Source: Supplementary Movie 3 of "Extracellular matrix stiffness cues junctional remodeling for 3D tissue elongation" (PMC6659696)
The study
The egg chamber, or follicle, is an epithelium surrounding a lumen. It starts out nearly spherical and becomes an ellipsoid, longer along its anterior-posterior (A-P) axis. The authors image whole follicles in 3D and ask which cell behaviours could account for this, including division, shape change and rearrangement.

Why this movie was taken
It is part of the analysis of division orientation in control follicles. A stage 6 follicle (label "st.6 control"), at a stage when epithelial cells still divide, was imaged live outside the fly. Jupiter-GFP (grey) binds microtubules and is used to mark mitotic spindles and midbodies. Single panel, a close-up of epithelial cells. The methods say division orientation was imaged by light-sheet microscopy. The printed clock runs from 0' to 40' (minutes) over 21 frames, about 2 min apart if evenly spaced. No scale bar is visible, and the direction of the A-P axis in the frame is not labelled.

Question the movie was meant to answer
How is the mitotic spindle oriented within the epithelial plane over the course of a cell division?

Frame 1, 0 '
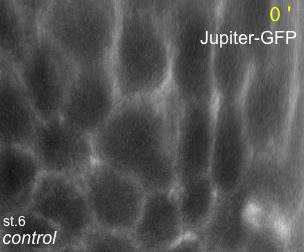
The follicle epithelium at stage 6 is a single layer of somatic cells wrapped around the germline, with apical sides facing inward and basal sides on the basement membrane. Its cells are still in mitotic cycles, which in flies end around this stage, when Notch signalling switches them to endocycling. Each division must keep the spindle in the plane of the layer so that both daughters stay in the epithelium. The angle within that plane is a separate matter: a consistent bias along A-P could help elongate the tissue, and the movie probes whether a spindle holds such an angle as division proceeds.

Most cells here are in interphase. Jupiter-GFP marks microtubules concentrated along the cell periphery, while nuclei, which exclude them, probably account for the dark centres. The elongated profiles to one side may reflect the curved epithelium being cut obliquely rather than true cell stretching. One cell near the lower edge already seems mitotic, with two dense microtubule masses side by side, probably the halves of a spindle. The large central cell has no spindle, but its broad, rounded dark interior could mean it is nearing mitosis. The compact bright spot at its border could be a midbody left from an earlier division or a centrosome; one frame cannot tell.

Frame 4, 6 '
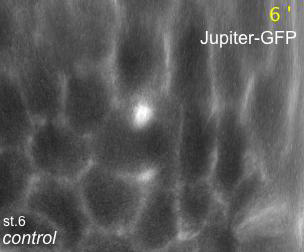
The large central cell has entered mitosis, as its broad dark interior hinted. By 4' two microtubule foci have appeared at opposite ends of it, and by 6' both are stronger, one still much brighter than the other. They are most likely the asters of two separated centrosomes. In other dividing cells, maturing centrosomes boost microtubule nucleation while the interphase array breaks down, which fits the loss of the diffuse signal along this cell's border. The zone between the foci still lacks dense microtubules, so this is probably prophase or early prometaphase, before a spindle has formed. The unequal brightness may only mean that the poles lie at different depths. The line joining the poles runs roughly parallel to the long sides of the elongated neighbours, giving a starting angle to follow.

The other mitotic cell has probably just entered anaphase. Its two half-spindles stay close together up to 2', as in metaphase, but by 4' they have moved apart and the axis has swung by roughly 40°, so this spindle too seems to turn as its chromosomes separate, unless part of the swing is tilt in depth. By 6' long fibres span the space between them, consistent with anaphase elongation and a central spindle.

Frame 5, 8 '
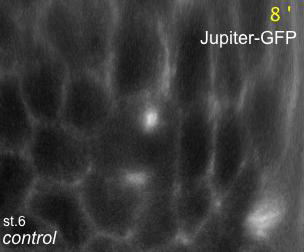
The two centrosomes of the central cell are turning about each other before a spindle exists. Between 6' and 8' the asters shift in opposite directions, swinging the line between them by roughly 15-20° with little change in their separation. Drift would carry both the same way, so this looks like real rotation, probably driven by dynein at the nuclear envelope or cortex pulling on astral microtubules. The space between the asters still lacks dense microtubules, so the nuclear envelope is probably still intact or only just breaking down. The starting angle is therefore not yet fixed.

In the other mitotic cell, the loose fibres that spanned the separated poles are drawing together into one shorter, denser microtubule mass that still looks fibrous. Two half-spindles, poles moving apart, long fibres and now compaction is the order expected of a cell passing through anaphase, so this mass is probably its central spindle being gathered between the future daughters. A spindle only now assembling would not explain the earlier half-spindles.

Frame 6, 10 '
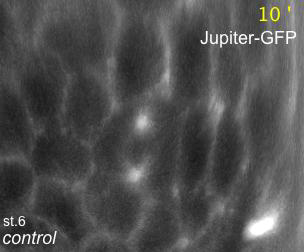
In the central cell the centrosomes are still adjusting their positions before a spindle forms. The asters sit about 15% closer together, and the line joining them has moved a few degrees nearer to the long sides of the elongated neighbours. The brighter aster moved about twice as far as its partner, so simple drift is an unlikely cause, although a tilt in depth could account for some of the apparent shortening. The two asters now match, mainly because the brighter one has lost signal while the dimmer one gained little. That favours the pair lying more nearly at one depth, or microtubules leaving the stronger pole, over a burst of nucleation at the weaker one. The dimmer aster's outline has become more star-like. No dense fibres bridge the gap, so the division angle remains provisional.

In the other mitotic cell, the broad microtubule mass has collapsed into a narrower, much brighter bar, as in late anaphase or telophase, when a contractile ring squeezes the central spindle toward a midbody. No furrow is clearly visible, so the ring itself is inferred.

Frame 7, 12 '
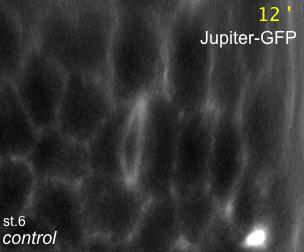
The central cell has built a bipolar spindle, probably because its nuclear envelope has broken down and let microtubules from the two centrosomes interact with the chromosomes and with each other. Within one 2 min interval, the separate asters give way to curved fibre bundles that converge at two poles around a dark core. That core probably holds chromosomes or nuclear space that microtubules have not yet filled, which suggests prometaphase rather than a finished metaphase spindle. The poles are now roughly a third farther apart, probably pushed outward by sliding of antiparallel microtubules and pulled by cortical dynein. A spindle tilting into the focal plane could add to the apparent lengthening. Its axis stays within a few degrees of the line between the asters at 10', so the spindle has taken up the angle reached after the centrosome rotation.

In the other mitotic cell, the bar has shortened into a compact, very bright spot, which favours a midbody forming in late cytokinesis over a spindle.

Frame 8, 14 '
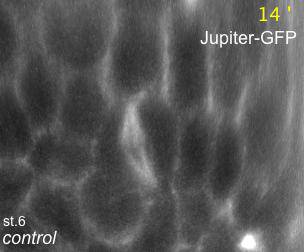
The assembled spindle now turns as a unit, so spindle formation did not fix the division angle. Its two ends swing in opposite directions, tilting the axis by roughly 20° and carrying it across the long direction of the elongated neighbours, while the spindle's main body stays about the same length. Drift would not produce this, and the sense is opposite to the centrosome rotation seen at 8', so it does not simply continue that turn. Unequal cortical dynein pull on the astral microtubules is a likely cause. One pole ends in a short, bent extension toward the cell edge, which may be an astral bundle under such pull or a pole not yet aligned with the rest.

Microtubules now fill most of the dark core, leaving only a faint dimmer zone near the middle that could hold congressing chromosomes. This fits late prometaphase or early metaphase; the whole image is brighter, so intensity alone says little.

The neighbouring division's bright spot is smaller and rounder, as expected of a compacting midbody.

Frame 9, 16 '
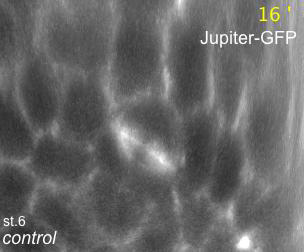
The spindle keeps turning, now faster, while it organises into what looks like metaphase. Its poles again move in opposite directions, swinging the axis a further 35-40° in the same sense as before, so it now lies steeply oblique to the long sides of the elongated neighbours. Two successive turns in one direction suggest sustained torque, probably from cortical dynein pulling unevenly on astral microtubules, rather than random wobble. The division angle is clearly still open.

Jupiter-GFP now marks two bright half-spindles separated by a dimmer band, where aligned chromosomes probably displace microtubules. The spindle is about a fifth shorter, which fits compaction into metaphase and argues against anaphase elongation, although a tilt in depth could also foreshorten it. Part of the apparent rotation could come from such a tilt too. The bent extension at one pole is gone, so it was probably a transient bundle or an unaligned pole.

The neighbouring division's midbody remains compact and bright.

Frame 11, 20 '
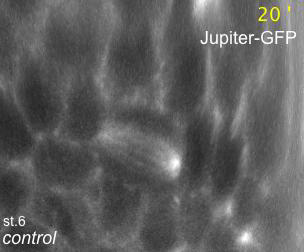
The central cell has probably entered anaphase, with its spindle now settled near its final angle. The axis turns roughly another 10-15° in the same sense by 18', then barely moves by 20', leaving it closer to crosswise than parallel to the long sides of the elongated neighbours. The cortical torque may have become balanced, perhaps because the poles reached a stable position.

Up to 18' Jupiter-GFP still marks two dense half-spindles flanking a dimmer band, as in metaphase. By 20' that pattern is gone: the spindle is about 40% longer from end to end, and fainter fibres run between the poles. This fits kinetochore fibres shortening as chromatids move poleward, while sliding interpolar microtubules lengthen the spindle. The chromosomes are unlabelled, so their separation is inferred. A tilt into the focal plane could add some length, but would not by itself dissolve the half-spindles. The unequal poles probably lie at different depths.

The neighbouring midbody persists as a compact, bright bundle, which shows that its microtubules are still there but not whether that pair has separated.

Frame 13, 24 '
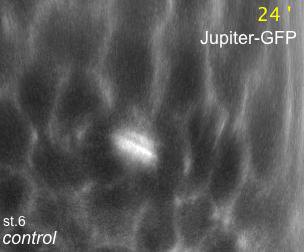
The central cell has moved into late anaphase or telophase, rebuilding its spindle into a central spindle between the future daughters. By 22' the bright pole has faded and Jupiter-GFP marks only loose, roughly parallel fibres across the cell's middle. By 24' these have become one dense, very bright bundle, shorter than the anaphase spindle and midway between its former poles. In other animal cells, antiparallel microtubules are cross-linked by PRC1-family proteins and centralspindlin, then gathered by the contractile ring. That probably happens here, though no furrow is clearly resolved. The dark regions flanking the bundle are probably the forming daughters.

The bundle stays within about 10° of the 20' axis, so the angle reached after metaphase rotation seems to carry into cytokinesis. This sequence of loose fibres, then a bar, repeats the neighbour's and supports reading that one as late division.

The neighbour's midbody has dimmed strongly, through microtubule loss or a shift out of focus; abscission cannot be inferred.

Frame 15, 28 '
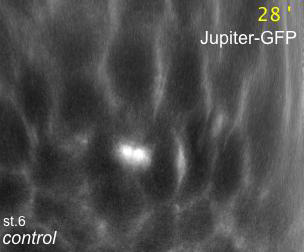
The central cell is in telophase and compacting its central spindle into a midbody, probably because the contractile ring is squeezing the antiparallel microtubules together. Jupiter-GFP's bundle loses about a quarter of its length between 24' and 28' and resolves into two bright lobes, notched at 26' and split by a thin dim line at 28'. The line probably marks the microtubule overlap, where densely packed midbody proteins could exclude Jupiter; in other animal cells this zone is often poorly stained for tubulin too.

Darker regions flank the bundle as the daughters should, with a faint lighter strip between them that may be their new boundary, though no ingressing furrow is resolved. A brightening crescent along one daughter's far edge could be its cortical microtubules regrowing, or the adjacent cell's.

The bundle's axis turns another 10-15°, becoming more crosswise to the elongated neighbours. The division angle is therefore largely kept but still adjusts during cytokinesis, perhaps as the daughters settle against their neighbours.

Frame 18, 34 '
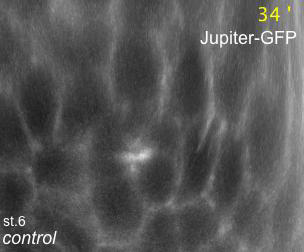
The central cell's daughters are in late cytokinesis, with their midbody thinning between them. The dense two-lobed bundle persists through 32', its lobes becoming unequal, then by 34' dims and collapses into a slender bar. Microtubules are probably being lost from the bridge, though a shift in depth could contribute. Fainter Jupiter-GFP now fans out on both sides of the bar, as expected if microtubules are growing along the new cell boundary, but membrane is unlabelled.

The daughter next to the elongated neighbours has a rounded dark interior, probably a re-forming nucleus, within a clearer microtubule-rich edge, and the bright crescent seen at 28' fades to an ordinary border of that cell. Its sister, on the opposite side of the bar, is still paler and shows no clear nuclear outline in this plane. The large round dark interior beneath the pair is not a daughter: that neighbour has occupied the same place since before the mother divided. The midbody thus sits between the two daughters, near the corner where they meet this neighbour.

The bridge is not rigid. The bar swings by about 20-25° by 30', back by 32' and forward again by 34', while staying broadly crosswise to the elongated neighbours, so it pivots locally and the pair's overall arrangement is kept. Abscission is not evident.

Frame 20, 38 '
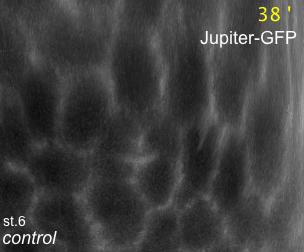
The daughters are dismantling their midbody microtubules and returning to interphase. Jupiter-GFP on the bridge drops sharply by 36' and is a faint, slender bar by 38', although the whole image dims somewhat and cells beside the pair come in and out of focus, so part of the loss may be depth.

The bar now crosses a faint line running between the dark interior of one daughter and the paler body of its sister, as a bridge spanning a new daughter-daughter boundary would. Beyond the bar this line meets the border of the uninvolved neighbour beneath the pair, so the three cells share a corner there. This supports reading the fans seen at 34' as microtubules along the daughters' boundary.

The fading does not show that the cells have separated. In other work, Drosophila follicle cells keep ring canals between them that can equalise protein levels (cited in PMC12259129), so a bridge could outlast its microtubules.

The bar tilts roughly another 10-15° by 36' and swings back by 38', a wobble with little net turn. The bridge therefore remains broadly crosswise to the elongated neighbours, close to the orientation set by late metaphase and refined during cytokinesis.

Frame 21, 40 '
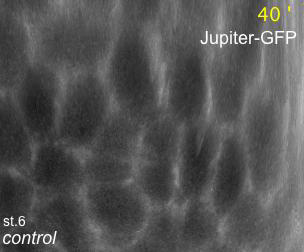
The daughters have largely returned to an interphase arrangement, with the midbody's microtubule bundle no longer distinguishable. The slender bar seen at 38' is gone, leaving at most a diffuse trace, even though the surrounding tissue looks brighter, so overall dimming cannot explain its loss. Remaining bridge microtubules have probably disassembled, but neighbouring cell outlines also change, so a shift in focal plane could have removed the bar from view. Either way, abscission or a lasting ring canal cannot be judged without a membrane or ring marker.

Jupiter-GFP still marks a band between the two daughters, running roughly parallel to the long sides of the elongated neighbours, and a thin line now closes the paler daughter off from the round neighbour beneath it. The band is probably microtubules along the new boundary, as expected if the cell divided crosswise to the elongated neighbours. One daughter has the dark, rimmed interior of an interphase cell; its sister is still paler, perhaps because its nucleus lies out of this plane.

In this cell, then, the early centrosome axis did not predict the division angle: the spindle made its largest turns before anaphase, with smaller adjustments afterward. The authors describe the turn in this movie as running from latitudinal to A-P, which would make the long sides of the elongated neighbours latitudinal. One division cannot show a tissue-wide bias.

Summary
Follicle cells divide within a single epithelial layer, and astral microtubules and the cortex probably set the spindle's angle in that plane. At 0' the central cell was in interphase. Jupiter-GFP showed two asters by 4-6', which rotated by 8' and became equally bright by 10'. A bipolar spindle appeared at 12', probably after nuclear envelope breakdown. It turned as a unit from 14' to 18', reached a metaphase-like form at 16', and settled by 20', when its lengthening and lost half-spindle pattern suggested anaphase. Its fibres condensed into a central spindle bundle by 24' and a two-lobed midbody by 28'. One daughter showed a clear interphase-like interior from about 34', while its sister stayed paler, and the midbody bundle was indistinguishable by 40'. A second cell, metaphase-like at 0-2', ran ahead: its half-spindles separated by 4', and its bundle formed a bar at 10' and a midbody-like spot by 12-16'. Chromosomes and membranes were unlabelled, so stages are inferred from microtubules.

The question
The movie answers this for one cell. The spindle is not held at its starting angle. The aster axis lies nearly parallel to the elongated neighbours at 10', and the spindle keeps it at 12'. The spindle then turns by roughly 75° in one sense between 12' and 18', and barely moves by 20'. The 10', 16' and 28' frames show this best. The central spindle and midbody stay broadly crosswise (24-38') but still pivot, and the 40' boundary agrees. Apparent angles may include tilt in depth. The A-P axis is not marked in the frames; the authors describe the turn as latitudinal to A-P, which fits if the elongated neighbours' long sides are latitudinal. In the wing disc, too, spindle angles relative to the tissue plane vary widely until anaphase and do not predict the division (PMC4958339). Only one division is followed throughout, so a tissue-wide bias or an effect on elongation cannot be judged.

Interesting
1. The spindle turned one way from 12' to 18', opposite to the brief centrosome rotation at 6-8'. Whether cell shape guided it is unclear: the mother's dark interior was stretched along a diagonal at 0', but no longer at 2'. The rotation is fairly certain, its cause is not. Membrane and Mud (NuMA) markers in 3D, with Mud or dynein reduced, would test this.

2. The second cell's axis also turned, by roughly 40° between 2' and 4' as its half-spindles separated, and by about 60° in all by 10'. In the central cell the bundle and bridge rocked by 10-25° after anaphase. Neighbours or asymmetric ring closure might reposition daughters, making the final pair angle differ from the anaphase angle. Confidence is moderate, since tilt in depth could contribute. Labelling myosin, membranes and chromosomes, and cutting neighbouring junctions with a laser, could separate these causes.

3. The midbody lay between the daughters, close to the corner they share with the neighbour beneath them, and its microtubules faded within about 12 min of 28'. This could reflect a bridge maturing into a ring canal, as follicle cells are known to have (cited in PMC12259129). Confidence is low, because focus changed. Imaging Pavarotti with a membrane marker, then testing cytoplasmic exchange by photoactivation, would help.

